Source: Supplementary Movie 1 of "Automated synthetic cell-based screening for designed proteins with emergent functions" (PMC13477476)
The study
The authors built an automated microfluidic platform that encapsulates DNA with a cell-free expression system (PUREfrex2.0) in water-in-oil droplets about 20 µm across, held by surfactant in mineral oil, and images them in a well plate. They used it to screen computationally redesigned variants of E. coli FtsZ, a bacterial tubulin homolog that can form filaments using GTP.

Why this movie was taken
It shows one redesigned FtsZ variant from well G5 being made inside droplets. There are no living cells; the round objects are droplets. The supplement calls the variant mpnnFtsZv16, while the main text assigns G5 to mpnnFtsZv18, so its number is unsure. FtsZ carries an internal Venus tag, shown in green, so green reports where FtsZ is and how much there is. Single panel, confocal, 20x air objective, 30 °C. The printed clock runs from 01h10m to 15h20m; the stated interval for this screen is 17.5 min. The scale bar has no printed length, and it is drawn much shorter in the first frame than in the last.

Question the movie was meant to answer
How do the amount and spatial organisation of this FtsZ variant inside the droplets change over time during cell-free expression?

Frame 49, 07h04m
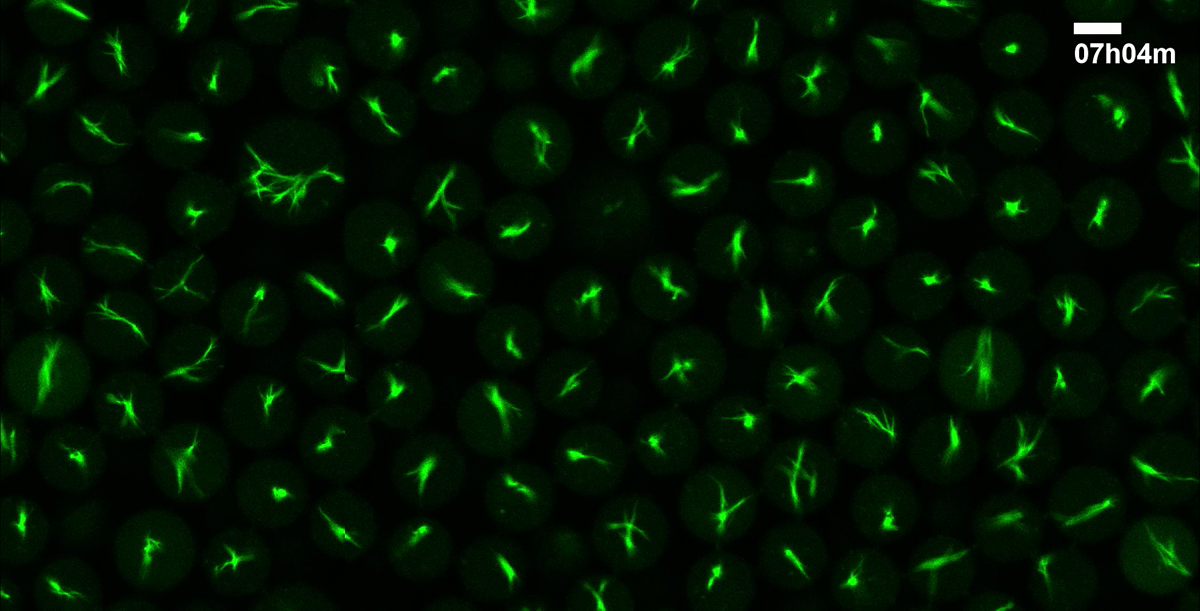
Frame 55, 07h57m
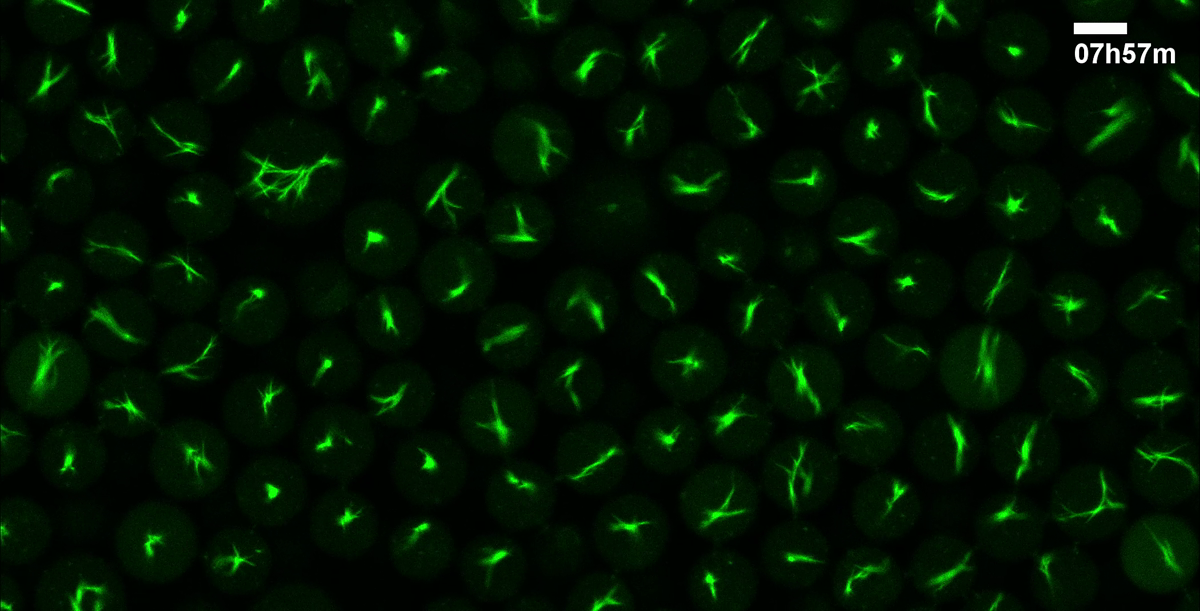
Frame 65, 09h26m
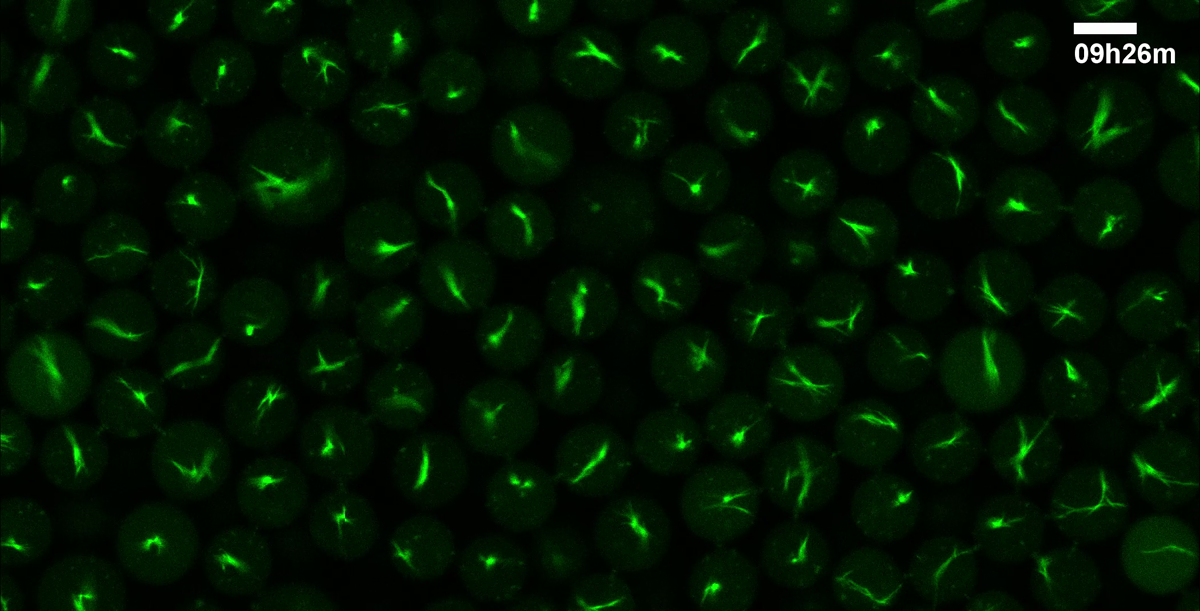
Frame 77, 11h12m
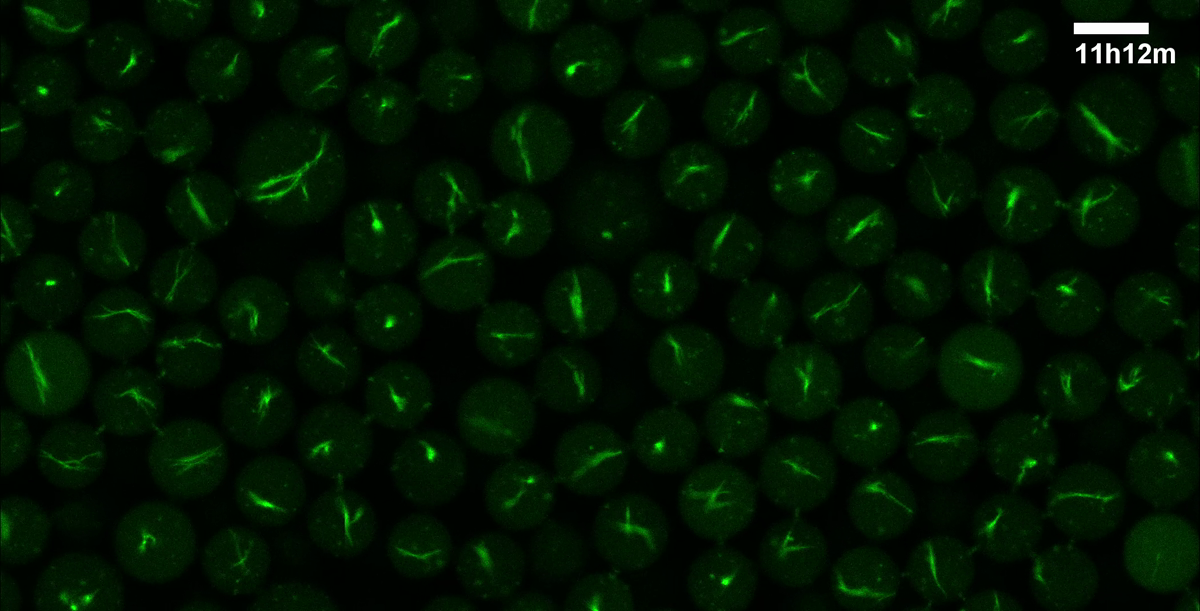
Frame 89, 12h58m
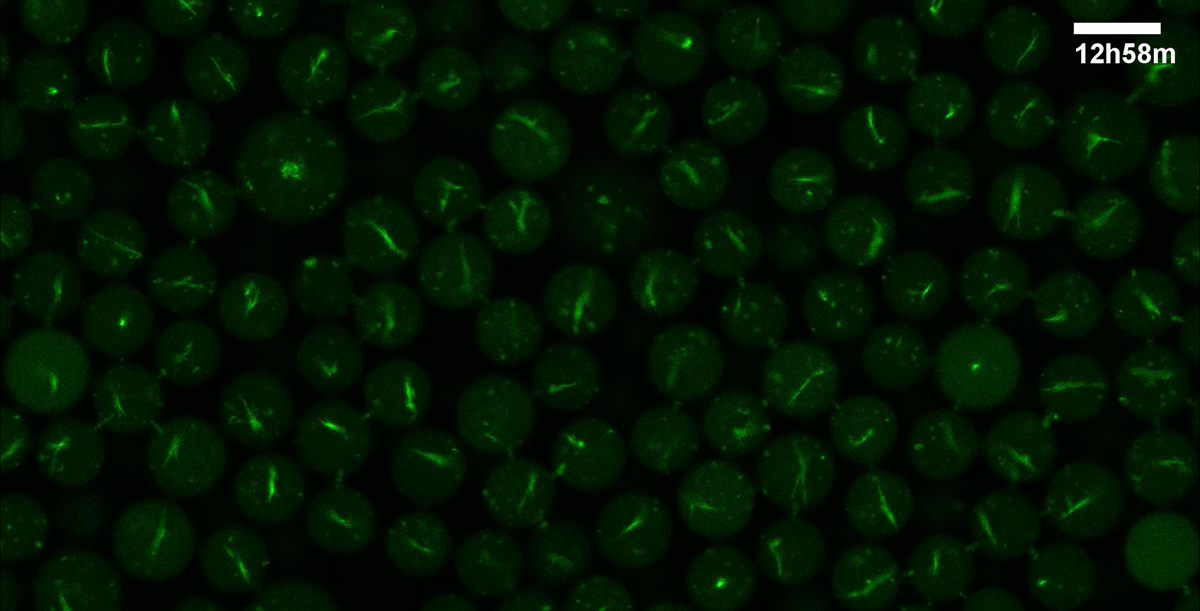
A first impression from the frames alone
FtsZ-Venus builds up in short, beaded bridges between droplets that should be isolated. Seen: faint tails at contacts by about 7 h become bright, dotted stalks that cross the dark oil between droplets, stay at the same places for hours and multiply by the end. My notes counted signal above the lumens at over 40% of followed contacts by the end. They begin before bundles shrink, so bundle breakdown is not their only source. Inference: protein may enter tiny satellite droplets or surfactant aggregates at contacts, or adsorb to an adhesive interface that droplets share. If the stalks conduct material, droplets are not independent genotype compartments, which matters for a screen. Exchange between droplets is not shown.

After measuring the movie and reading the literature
Filament protein collects in links between neighbouring droplets
In one movie, 40 of 125 close-neighbour droplet pairs end up with a persistent fluorescent spot or short link of a bacterial filament protein in the dark gap between them, first appearing while the main bundles are still large; whether it truly spans the gap, or lets anything through, is untested.

What decides this finding is partly missing: there is no z-stack, Venus-only movie, surfactant stain or bleaching for this well. The observation can be tested; its cause cannot.

Seen. FtsZ-Venus signal appears in dark gaps between neighbouring droplets. After subtracting the blur of both edges, 0 of 114 close pairs show an excess on the line of centres at frame 25, 35 of 115 at frame 57 and 40 of 125 at frame 105. The same measurement beside that line gives zero. Bundle tips inflate early counts, but after removing pairs with a nearby bundle 14 of 95 remain at frame 49, when bundle area peaks, and 23 of 97 at frame 57. Bundle breakdown therefore did not start the links, though it may feed later brightening. Pairs picked at frames 53-57 stayed linked in 29 of 33 cases, against 9 of 85 others, and the contrast holds at matched gaps.

Corrections to the first reader. The final fraction is 32%, not over 40%. Late change is mostly brightening. Of 23 strong links, 12 look beaded and 11 do not. Most close pairs, 85 of 125, have no link.

Inferred. I favour protein sticking at small adhesive contacts. In the same paper, ZipA with FtsZ builds plates at droplet contacts, so such contacts can gather FtsZ. Evidence against this reading: the links are wider than puncta in the lumen and extend over a gap of about 10 px. Satellite droplets or necks remain possible, and my search for free satellites failed as a test. Clumps inside the droplets but out of the imaged plane also remain possible with a 20x air objective.

Exchange is not shown. Brightness did not convincingly equalise across linked pairs (p=0.09), but every droplet in a well carries the same construct, so the test is weak. For the same reason genotype mixing is not a concern within this screen; it would matter for pooled libraries.

Source and literature. The paper reports contact anchoring only with ZipA. Supplementary Fig. 8 shows gap dots in G5 without comment; small sfGFP and other panels show no clear link, at low resolution or early times. The nearest opened paper is the source itself; PMC4735829 describes dye transport, not visible links. What remains new is modest: late accumulation at droplet contacts without a co-expressed anchor, in one well. A z-stack with Venus-only and wild-type FtsZ wells at 15 h would test it.

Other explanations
(a) Satellite droplets, aqueous necks or surfactant-rich phase at contacts loaded with protein: about 25%. For: beads in the gap, axial extension, some brighter than lumen. Against: nothing decisive; my search for free bright spots in the oil failed as a test, returning 178-319 peaks per frame, even at frame 25, mostly not at contacts and probably largely droplet edges and untracked droplets. (b) Out-of-focus or refracted view of clumps inside each droplet near a contact: about 20%. For: single plane, 20x/0.80 air objective, greater width. Against: narrow confinement on the line of centres. A z-stack is needed and cannot be made here; the observation would then be accumulation near contacts, not a link across oil. (c) Bundle tips: contribute to early counts (22/114 falls to 14/95 at frame 49) but not to the late links (40/125 unchanged). (d) Blur, drift or display scaling alone: under 3%; zero off-axis, persistent at gap-matched pairs. (e) Open channels with exchange: about 3%. Lumen-brightness difference changed -0.008 log units in linked and +0.017 in unlinked pairs, p=0.09: no convincing equalisation, and weak because all droplets carry the same construct.

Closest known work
Nearest opened: PMC13477476 (source): ZipA-FtsZ at droplet contacts. Same oil, label and location. Different: ZipA present, plates/rings from the onset; here no ZipA, small, late, in about one third of close pairs. What is left as new is only this late contact-linked accumulation without a co-expressed anchor. PMC4735829 (opened, passages): small dyes pass between surfactant-stabilised droplets via surfactant assemblies, faster near contact; fluorinated oil, no visible links, no protein link. Abstracts only, not opened: PMC13725418 (protein particles glue two oil-droplet interfaces), PMC5057132 (FtsZ at phase interfaces in microdroplets), PMC7407938 (Span 80 and droplet interface bilayers).

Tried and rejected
An absolute threshold was biased by rising lumen and replaced. Averages of linked pairs were selected on the same signal, so an independent early selection was added. Pairs ending wide apart (17-26 px) showed apparent links in up to 4/29 mid-movie, which looked like evidence against proximity; at those times their gaps were mostly 11-16 px, with one at 18.8 px. Bundle-tip exclusion lowered early counts. The free-spot search was uninformative. Lumen equalisation: no clear effect; linked and unlinked droplets have similar radii. A vertical discontinuity near x=345 px, possibly a tile join, was not corrected and could affect a few pairs. Literature searches gave no direct match, which is not proof of absence.

